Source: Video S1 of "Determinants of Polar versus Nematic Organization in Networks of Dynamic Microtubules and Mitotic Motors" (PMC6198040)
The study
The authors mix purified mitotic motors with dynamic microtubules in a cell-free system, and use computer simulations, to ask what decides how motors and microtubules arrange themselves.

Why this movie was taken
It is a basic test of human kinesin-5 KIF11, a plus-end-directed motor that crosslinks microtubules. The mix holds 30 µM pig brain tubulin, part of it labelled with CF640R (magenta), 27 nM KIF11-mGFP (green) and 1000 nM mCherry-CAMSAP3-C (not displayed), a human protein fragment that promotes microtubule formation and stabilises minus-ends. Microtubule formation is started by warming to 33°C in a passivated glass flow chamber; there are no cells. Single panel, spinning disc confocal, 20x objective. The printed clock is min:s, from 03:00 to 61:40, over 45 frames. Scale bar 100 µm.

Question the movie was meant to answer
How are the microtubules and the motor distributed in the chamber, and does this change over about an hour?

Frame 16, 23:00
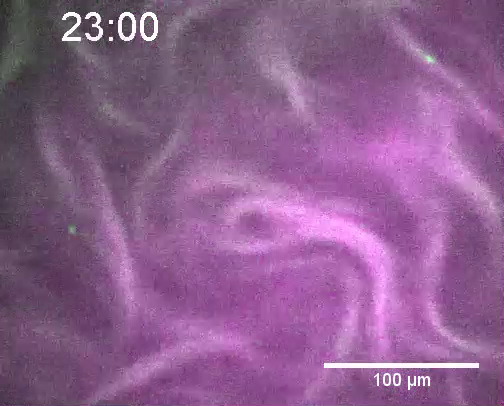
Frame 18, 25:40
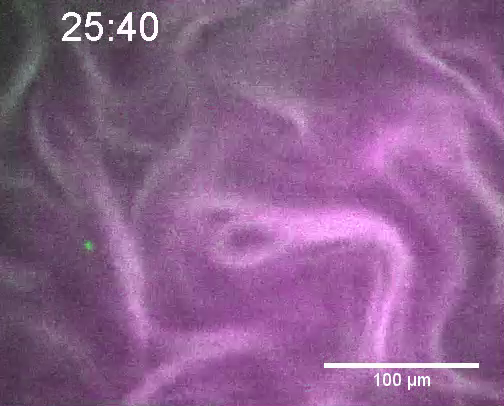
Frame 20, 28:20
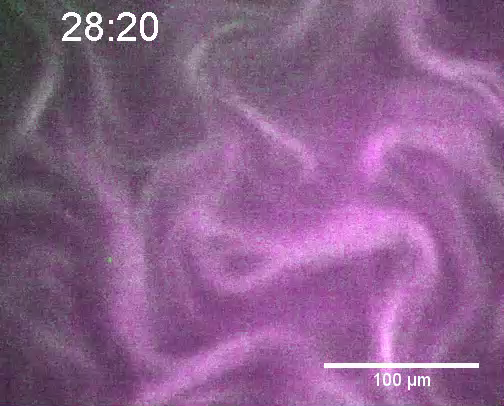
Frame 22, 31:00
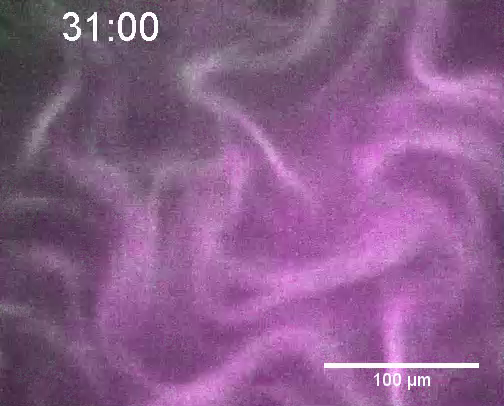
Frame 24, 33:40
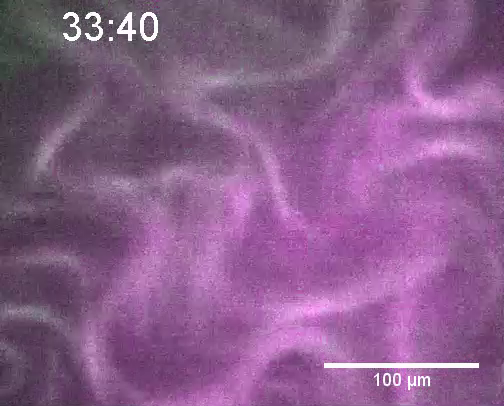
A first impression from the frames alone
The two ends of one bundle move apart in opposite directions, the clearest sign of internal extension. Seen: from 23:00 to 29:40 the looped end moves one way by roughly 20 µm while the bend at the other end moves the opposite way by roughly 40 µm. By eye on the contact sheets, the nearly straight segment between them goes from about 100 µm to about 160 µm. It also broadens and dims toward 31:00. Bulk drift cannot move both ends of one object apart. Inference: this fits material being redistributed along a lengthening bundle by KIF11 sliding. The rate is over 100 nm/s, faster than one antiparallel pair slides in the earlier-cited work, so many overlaps in series would have to add up. Microtubule growth, unbending of the arm, slack from out of focus or an extensional flow remain possible. The notes treated this stretch in pieces and called the length gain unproven over one short interval; the sustained, opposed motion over several minutes is stronger evidence.

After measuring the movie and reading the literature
A microtubule bundle stretches from within, as reported
One bundle of microtubules mixed with a cell-division motor grew about one and a half times longer in under seven minutes, which fits the bundle stretching that the authors already reported and showed with bleached marks.

What cannot be tested comes first: this movie has no KIF11-inhibited sample, no tracers, no bleach marks and no z-stack of the bundle, so the cause of the lengthening is inferred.

KIF11 can hold two microtubules and push oppositely pointing ones apart, so a bundle of mixed polarity should lengthen from within. The first reader picked one bundle whose ends separate from 23:00 and asked whether this is such extension.

The observation holds for that one bundle (1 of 1). Chord grows from 91 to 152 µm in 400 s and the traced contour from 168 to 252 µm, with a few µm of tracing error. An outline carried by optical flow grows from 160 to 231-242 µm in 6 of 6 settings. The loop tip travels more downward (31 µm) than outward (17 µm), so the ends are opposed only along the bundle axis. Contour and chord grow together, so it is not unbending. Tubulin signal rose by 12% net, after a 21% peak, while length rose 50%. That favours redistribution, but added material is not excluded.

Across the movie, flow stretches along bundles and shrinks across them in 34 of 34 late frame pairs. Synthetic drift, random flow and uniform stretch do not imitate this. By segment, 87 of 112 lengthen, against 59% of displaced copies. Evidence against also exists. In frames 16-21 only 7 of 16 segments lengthen, no better than chance, so this stretch was not field-wide. Within the bundle, extension is concentrated in one part of the band and the arm, and the bundle broadens rather than thins. The contracting network shows no extension, and the HSET network no clear repeat.

The 150-210 nm/s end speed exceeds the 25-37 nm/s gliding speed in Fig S2E, so overlaps in series would be needed, as the reader inferred.

The source paper makes this claim already. Its text reports increasing bundle lengths and separating bleach marks; Fig S2A shows a bundle's ends separating and Fig S2B the marks moving apart at the same protein concentrations. My reading of S2B, 1.1-1.5e-3 per second, is close to 1.0-1.3e-3 here. Fig S4B simulates the process, and Figs 2, 3 and 6 show the wider conditions. Later papers report KIF11 extensile networks and bleach-stripe separation with kinesin-14. The finding is real and ordinary for this system. What remains new is one number from one bundle.

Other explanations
1. Feeding from the arm, merging neighbours, or the bend rolling along the bundle: about 12% as main cause. For: corridor signal rises 21% to frame 19; strands beside the bundle merge into it in frames 13-18; arm stretch is near the frame edge. Against: the outline carried by flow also lengthens, though flow along a smooth bundle is weakly constrained.
2. Passive stretching by flow from neighbouring active bundles: about 8%. For: no tracers, neighbours move too. Against: whole-field strain near zero; across the movie strain follows bundle orientation, and synthetic unoriented flow does not give that. This is a movie-wide argument and does not exclude it for this one bundle.
3. Length tilting in from out of focus: about 5% as main cause, likely a contributor. Network is 3D (Fig S2C); sharpness is nearly steady to frame 21, falls at 22.
4. In-plane unbending: excluded (contour grows with chord).
5. Microtubule growth: median about 16 nm/s at 1000 nM CAMSAP3-C (Fig 2B). It may lengthen filaments during sliding; alone it should raise the signal with length, and the rise was 12% for 50%.
6. Bulk drift: excluded, it cannot change contour.

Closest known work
Nearest: PMC6198040 (source, opened): same motor, mix and behaviour, with bleach-mark evidence stronger than this movie. Left as new: only a measured rate for this one bundle.
PMC9388136 (opened by keyword): KIF11 with docetaxel-nucleated microtubules makes extensile nematic networks by antiparallel sliding, about 30 nm/s per motor pair; stabilised microtubules.
PMC11268426 (opened by keyword): kinesin-14 bundles extend in length and contract in width; two bleached stripes separate at 4.5-8.8 nm/s for lines about 15 µm apart, roughly 0.3-0.6e-3/s by my division. Different motor. It also describes telescoping in kinesin-1 nematics.
PMC9835929 (not opened, abstract): kinesin-4 extensile dynamics.
Sanchez 2012 and Henkin 2014: cited in the source for kinesin-1 extensile bundles; not opened.

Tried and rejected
First trace switched loop strands and misplaced the bend in frames 15-16; redone in a check. First orientation run returned nothing; redone in a check.
Results against or weak: 7 of 16 segments lengthen in frames 16-21, below the null. Two points inside the band separate from 39 to 88 or 79 µm by frame 21 depending on tracker, while other inner pairs barely change or shrink (hole to band-left 22.8 to 20.3 in one tracker). HSET: along strain 0.088 against null 0.063, across -0.094 against +0.035 (22 of 23), but segments do no better than null, 50 of 76. mmc3: along -0.05 with SE 0.04 in both phases, along>across in 3 of 11 and 2 of 13: extension absent, contraction along bundles not established. Forward and reversed strain differ in size (0.50, -0.84), so only the sign is trusted. Displaced segments lengthen in 59%, so the segment method has a positive bias. Synthetic stretch was recovered at about 85% (0.53 of about 0.63e-3/s). Fig S2A labels jump from 01:10 to 02:20 between evenly drifting panels, so its rate (about 0.9e-3/s if labels are right) is uncertain.

